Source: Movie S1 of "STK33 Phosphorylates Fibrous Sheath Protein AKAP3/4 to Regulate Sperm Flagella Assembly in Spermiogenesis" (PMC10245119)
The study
The authors sequenced STK33 in men with non-obstructive azoospermia (no sperm in the ejaculate), then made mice carrying matching Stk33 mutations by CRISPR/Cas9 and examined their fertility, testes and sperm.

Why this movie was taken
It is part of the sperm analysis of the knock-in line. Stk33KI/KI mice carry a premature stop codon in exon 13 that mimics the human nonsense variant p.Glu446*; Stk33+/+ is the wild-type control. Sperm from the caudal epididymis were incubated in human tubal fluid medium with 10% serum at 37 °C, diluted, and recorded with a computer-assisted sperm analyser (IVOS II). The image is greyscale with bright sperm on a dark background; no fluorescent marker is used. There is one field at a time, with the genotype printed at upper left: the first usable frame is labelled Stk33KI/KI and the last Stk33+/+, so the label should be checked in every frame. Frame interval, playback speed and scale are not given, and no clock or scale bar is visible in the two frames seen.

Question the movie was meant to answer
How do sperm of the two genotypes compare in number in the field, in movement and in forward progression?

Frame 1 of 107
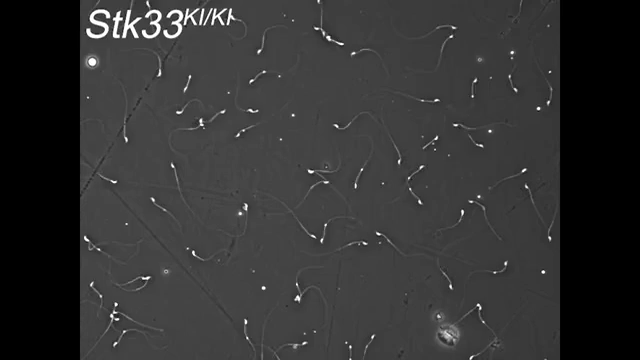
These are mature sperm released from the mouse epididymis: a compact head carrying the DNA, a midpiece packed with mitochondria, and a long flagellum. Normally, dynein motors slide the axoneme's microtubules to produce travelling bends that drive the cell forward, while outer dense fibres and, in the principal piece, a fibrous sheath stiffen the tail and anchor metabolic and signalling enzymes. These structures are built in the testis during spermiogenesis, where work on other Stk33-mutant mice places the kinase in flagellum formation. The movie probes whether a premature stop in exon 13 leaves sperm able to swim.

The label reads Stk33KI/KI, so this is the mutant, and it has still delivered dozens of sperm to the epididymis. Many have a head, a brighter proximal tail and a thin, faint distal tail. Several carry a bead partway along the tail, probably a retained cytoplasmic droplet, though a sharp bend could look similar. Others show only a short tail segment, which could be truncated or simply out of focus. A few heads lie clumped together. Curved tails do not prove beating, so motility and progression cannot be judged yet, and the count needs the wild-type field for comparison.

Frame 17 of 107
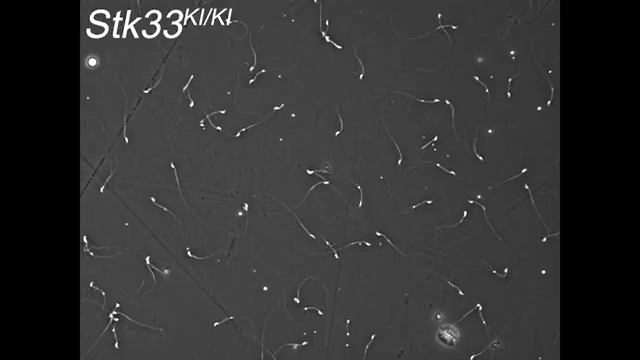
Some mutant sperm are beating and already swimming, so the premature stop has not abolished dynein-driven bending in every tail. About ten cells have carried their heads forward by a midpiece length or more, near the top, right of centre and along the lower left, and their tails follow them. Many neighbours keep the same position and posture throughout, so flow cannot explain these movements.

Much of this swimming is already turning. The sperm near the left edge bends its tail and swings from pointing right to pointing down and left, and a two-tailed pair below it pivots together while its joined heads are carried along. The beats are therefore strong enough to give thrust, but the thrust is being steered round.

The still cells may have faulty axonemes or accessory structures, be dead, or be stuck to the glass. Some short-tailed cells move, so their distal tails are probably blurred or out of focus rather than missing. Only the wild-type field can show whether this mixture is abnormal.

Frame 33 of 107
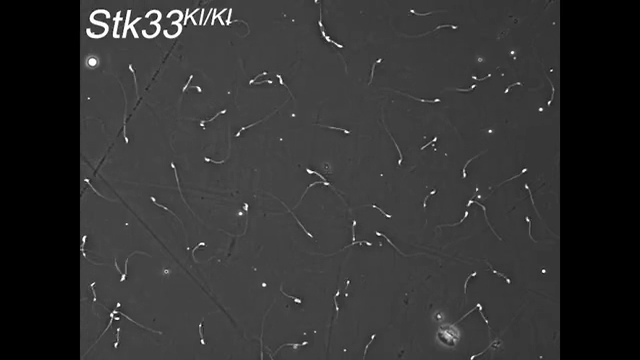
Some mutant sperm not only beat but also propel themselves, although mostly along curved paths. One left of centre moves steadily head-first, first down past its neighbours and then curling left. It covers roughly two midpiece lengths, with a faint tail trailing behind, so its distal flagellum is present and its bends are producing thrust. Near the left edge, two others swim and veer round, while one above centre turns the opposite way. Opposite turns beside motionless cells rule out drift.

An arc suggests that the flagellum bends more to one side than the other. Unbalanced dynein activity, calcium-dependent asymmetry or unevenly built accessory fibres could cause this, but wild-type mouse sperm also often curve in shallow chambers.

Many long-tailed sperm hold exactly the same pose, so a full-length tail does not guarantee motility here. Whether these cells are dead, stuck or have faulty motors remains open. The label is still Stk33KI/KI, so the comparison must wait.

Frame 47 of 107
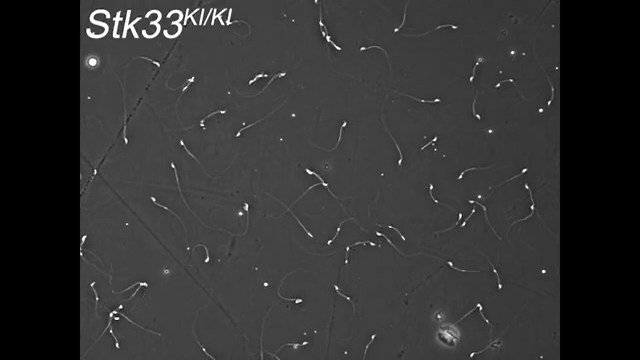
The motile mutant sperm keep producing thrust, but much of it goes into turning. The swimmer left of centre that had curled down and then left now goes left and up, covering about two midpiece lengths. Such a persistent one-way arc points to a lasting bend bias in its flagellum rather than random reorientation. Others turn the opposite way: near the top, two sperm swing their heads left and trail long curved tails. That need not mean an opposite bias. In other mouse sperm that are not rolling, the direction of circling depends on which flat face of the head lies toward the viewer (PMC4354980), and head orientation cannot be read reliably here.

Near the left edge, the two-tailed pair swings through roughly a right angle. Both tails change shape, suggesting two sperm joined at the heads and both beating, though a single two-tailed cell remains possible. Just right of it, a sperm rotates early, then nearly halts with its tail in a tight arc, as if pausing or tethered.

Many long-tailed neighbours remain motionless. The field is still Stk33KI/KI, so neither the arcs nor the still fraction can yet be blamed on the mutation.

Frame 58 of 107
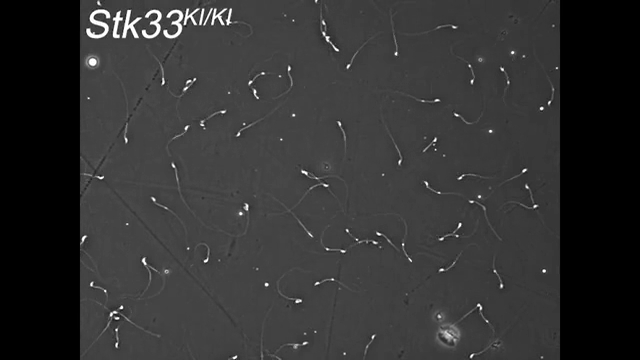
Several mutant sperm are now closing loops, so their thrust is sustained but wins them little ground. At least six swimmers, including the one left of centre, one near the upper left edge, one near the top and the two-tailed pair, have gone round circles about two midpiece lengths wide. Each head is now within roughly a midpiece length of where it was in the first frame. A circle this steady needs a persistently one-sided beat in a cell that is not rolling about its long axis, which would otherwise average the asymmetry out, as seen in other mouse sperm (PMC4354980).

In some cells the tail also hinges at one point. Just below the centre, a sperm swings its midpiece from pointing down to pointing right, while its long distal tail stays in a broad arc. The hinge is a bright bead at the far end of the midpiece. On a sperm to its right, the bead keeps the same distance from the head as the tail straightens and bends again, which favours a retained cytoplasmic droplet over an optical effect of bending. Droplet retention goes with a bent midpiece in other mutant mouse sperm (PMC9941515), but whether it promotes turning here is a guess.

The many still neighbours remain unexplained. The label is still Stk33KI/KI.

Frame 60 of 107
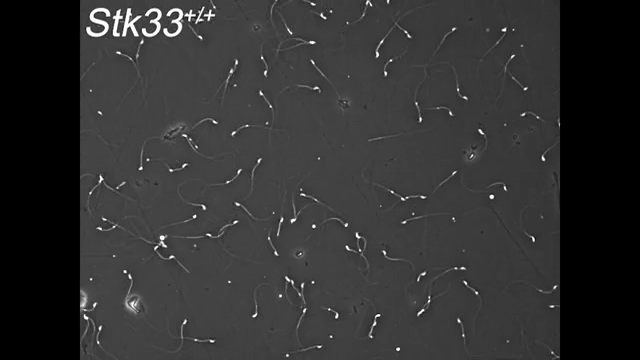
These are now wild-type sperm: the label reads Stk33+/+, so nothing here is a continuation of the mutant cells' behaviour. Intact STK33 has supported the same basic anatomy, with a hooked head, a brighter midpiece and a long, faint distal tail.

Several features seen in the mutant also occur here. Many wild-type sperm carry the bead at the far end of the midpiece, some tails bend sharply there, and heads gather in a clump around a bright particle on the left. Probable retained droplets and kinked or curved postures are therefore not specific to the mutation, which weakens any link between my earlier hinge idea and loss of STK33.

The wild-type field holds somewhat more sperm, but both fields hold dozens. Dilution and choice of field could account for that difference, so it is weak evidence for lower sperm output in the mutant. A single wild-type frame cannot show beating or progression; that comparison starts now.

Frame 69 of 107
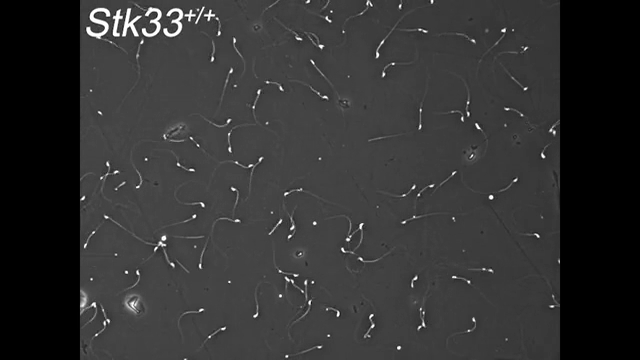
Wild-type sperm are converting flagellar beating into travel across most of the field, whereas more than half of the mutant sperm stayed put. Right of centre, low in the field, one advances head-first and almost straight, covering more than a midpiece length while its tail trails. Two near the top also progress to the right, and another in the lower centre advances left. Straighter stretches could come from bends that push nearly equally to both sides. They could also come from sperm that roll, since in other mouse sperm rolling averages an uneven beat into a straight path (PMC4354980); rolling cannot be judged here.

Turning is not unique to the mutant: right of the head clump, a wild-type sperm swings its head down and advances along an arc. Several full-tailed wild-type cells also hold their pose, probably dead or stuck, so immobility alone does not identify the mutation.

The difference so far seems to lie in how many sperm swim, while the swimmers of the two genotypes do not look very different in speed. Loss of full-length STK33 may leave fewer tails properly assembled or properly regulated, but these images cannot show axoneme structure.

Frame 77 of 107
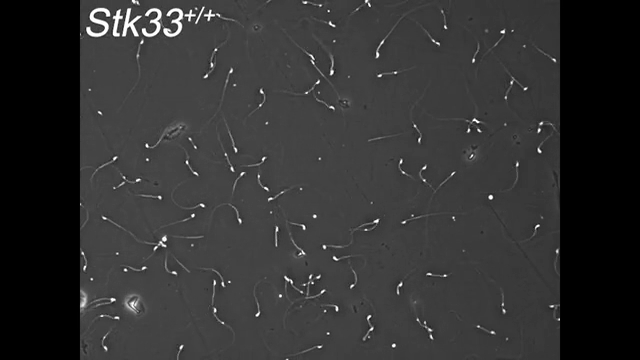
Wild-type sperm keep swimming in large numbers, and their beat works as propulsion requires. Left of centre, one sperm's midpiece bows one way, straightens and bows the other way as the cell advances, so its dyneins are probably being activated on alternating sides of the axoneme. The bead on its tail moves with it, so a probable retained droplet does not prevent swimming.

Many paths curve. The sperm low and right of centre that I called nearly straight now veers from rightward to downward over more than a midpiece length, so path straightness was a poor basis for separating the genotypes. Two others travel upward and bend left, while one at upper right advances nearly straight toward the edge. Another, just left of centre, swims until its head meets a particle.

Several full-tailed sperm remain fixed beside these swimmers. The clearest contrast with the mutant is still the larger moving fraction, which is consistent with more sperm having working flagella, though one field per genotype cannot prove the cause.

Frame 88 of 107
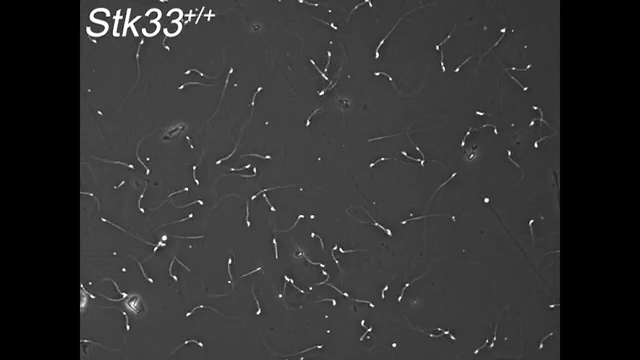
Wild-type sperm sustain their thrust well enough to swim past obstacles. The cell just left of centre whose head met a particle was not stopped by it: it has passed the particle and continues down and right. At left, another leaves a larger particle behind as it turns downward for about a midpiece length. Higher up, one crosses a neighbour's midpiece and keeps going, so these contacts did not trap the cells.

Just below the centre, neighbouring sperm turn in opposite senses, one from left to upward, another from down to rightward. Mouse sperm are flattened with a hooked head, and in other work non-rolling mouse sperm circled one way with one face of the head toward the viewer and the other way with the other face (PMC4354980). One bend bias could therefore give both turns, here and in the mutant, though the head faces cannot be read well enough to test it.

The head clump and several full-tailed cells stay put. The larger swimming fraction still separates the genotypes better than turn direction does.

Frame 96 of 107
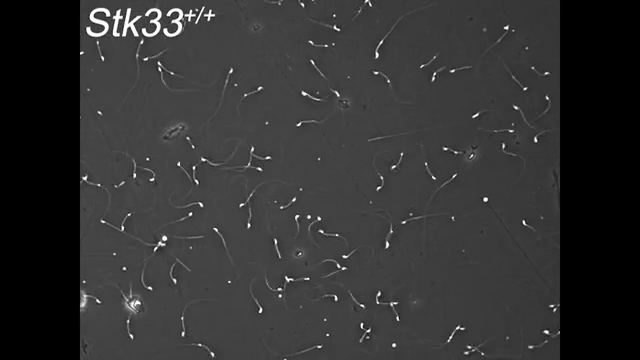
Most wild-type sperm still turn their beat into travel, but a few beat without progressing. Left of centre, one keeps its head in place while its midpiece bows to the side and straightens again. Nearby, another head barely moves while its tail swings through a wide angle below it. Their dyneins still bend the tail, so the heads are probably stuck to the glass. Lack of travel is therefore not proof of a faulty axoneme, in the mutant field either.

The swimmers keep curving. Near the centre, one sperm rises about a midpiece length while bending rightward, and its neighbour veers from upward to left, so opposite turns persist. At upper left, two swim side by side to the left and upward for over a midpiece length, ending with heads close together; whether they are attached is unclear.

The head clump and some long-tailed cells hold their pose. Wild type still differs most clearly from the mutant in how many cells progress.

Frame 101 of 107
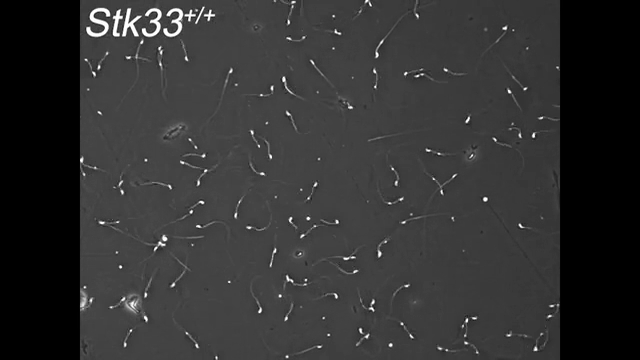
Wild-type sperm also keep turning one way for longer than a single bend, so a lasting flagellar bias is not peculiar to the mutant. Near the centre, the two neighbours seen curving apart have now crossed: one that was rising bends over to the right and slightly down, while the other continues from left to down and left. Right of them, a sperm with a long trailing tail veers from downward to rightward over more than a midpiece length. One-way turning alone is therefore not a sign of STK33 loss. What could still differ is how tightly and how completely the cells loop, because fewer of these wild-type swimmers have come round on themselves than in the mutant field.

Left of centre, one head stays in place while its midpiece swings from above it to its right. That supports working dynein in a sperm held at the head. Higher up, another pushes head-first past the particle it had met, so contact again fails to hold it.

Several long-tailed cells and the head clump remain fixed. The wild type still differs most in how many cells swim.

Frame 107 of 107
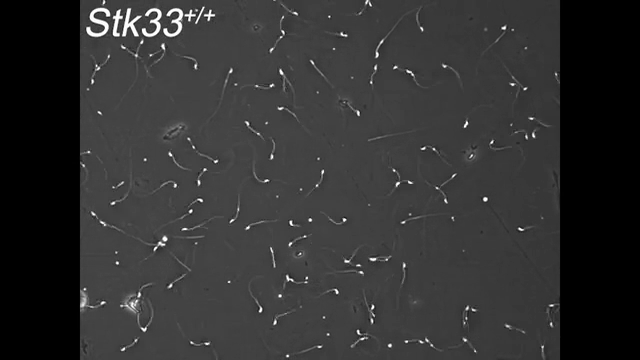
Wild-type sperm swim to the end, with bends reaching the head and the tail following. At left, one advances down and left along an arc, its long distal tail stretched behind it. Below the centre, another climbs about a midpiece length, while its neighbour to the left turns from downward to leftward. The cell beyond the particle has now cleared it. Others mainly reshape: near the left side, one midpiece goes from nearly flat to hooked with little advance, probably a beat whose thrust is being spent on turning.

The head clump and several long-tailed cells still hold their pose.

Overall, both genotypes contain motile, curving, droplet-bearing and still sperm. Wild type has somewhat more cells and clearly more swimmers, roughly three quarters of the sperm against about two fifths in the mutant. The mutant swimmers move their heads about as fast, but more of them loop back. Truncation of STK33 may therefore reduce how many flagella work, and perhaps how well the beat is steered, rather than abolish beating. Faulty tail assembly or faulty regulation of an intact tail could do this: in mice, mild STK33 inhibition lowered motility without the shape defects of the knockout (PMC11842024). One field each, with unseen axonemes, cannot settle it.

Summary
Sperm swim when axonemal dyneins slide microtubules and bend the flagellum, while outer dense fibres and the fibrous sheath stiffen it. In other work, Stk33-knockout male mice are sterile, with misshapen and immotile sperm (PMC11842024). No clock is visible, so times are frame numbers. The picture refreshes only every two or three frames, at about the same rate in both halves, so travel can be compared but single beats are mostly missed.

Frames 1–59 show Stk33KI/KI sperm. By frame 17 about ten have already travelled a midpiece length or more. Roughly two fifths of the sperm move, and by frame 58 at least six have swum loops about two midpiece lengths wide that end near where they began. The rest, including many long-tailed cells, hold the same pose.

From frame 60 the field is Stk33+/+, a separate sample. Roughly three quarters of these sperm move, often curving and passing particles or neighbours, up to frame 107. Some beat with the head held in place, and a clump and several long-tailed cells stay still.

Mutant sperm can therefore still beat and swim, but fewer do so in the field shown. Faulty tail assembly or regulation could explain this; neither is visible here.

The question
Partly answered. Number: the wild-type field holds somewhat more sperm, about a quarter more by area, but both hold dozens, and dilution or field choice could explain the gap. Movement: this is the clearest difference, about 40% of sperm area moving in the mutant against 70–75% in wild type. However, the wild-type field in the paper's second movie gives only about 50–55%, so wild-type fields differ from each other nearly as much as the mutant differs from the lower of them. Forward progression: more wild-type cells progress. Swimmers of both genotypes move their heads at similar speed, but among cells followed longest, about half or more of the mutants turned through over half a circle, against about a quarter of wild type in either movie. Shorter stretches show no such difference, so tighter looping is suggestive only. One field of mutant sperm gives no rates for the animals and cannot prove the cause.

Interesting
1. The allele seems to keep some function. Many Stk33KI/KI sperm swim, whereas the second movie's Stk33-/KI field, with one truncated and one null copy, shows few complete sperm and almost no movement. The human stop, Glu446, lies well beyond the ATP-binding and activation-loop residues of the kinase (up to about residue 284 in the structure in PMC11842024), so a shortened but partly active enzyme is possible; its level may matter. Moderately sure of the contrast, unsure of the cause. Test: protein level and kinase activity in both genotypes, then flagellar electron microscopy.

2. Mutant sperm with long tails either swim in loops or stay still, side by side. Looping could reflect a more one-sided beat or less rolling, since rolling straightens an asymmetric beat in mouse sperm (PMC4354980). Opposite turn directions need no separate explanation, because they follow which face of the head is toward the viewer. Low confidence that looping is increased. Test: high-speed imaging of head face and waveform over many fields, with a viability dye and non-stick slides.

3. Many sperm of both genotypes carry a bead at the far end of the midpiece, probably a retained cytoplasmic droplet, sometimes with a kink there. It travels with swimming cells, and could reflect incomplete epididymal maturation or the medium rather than STK33 loss. Fairly sure of the bead, less of its identity. Test: droplet markers and counts along the epididymis.

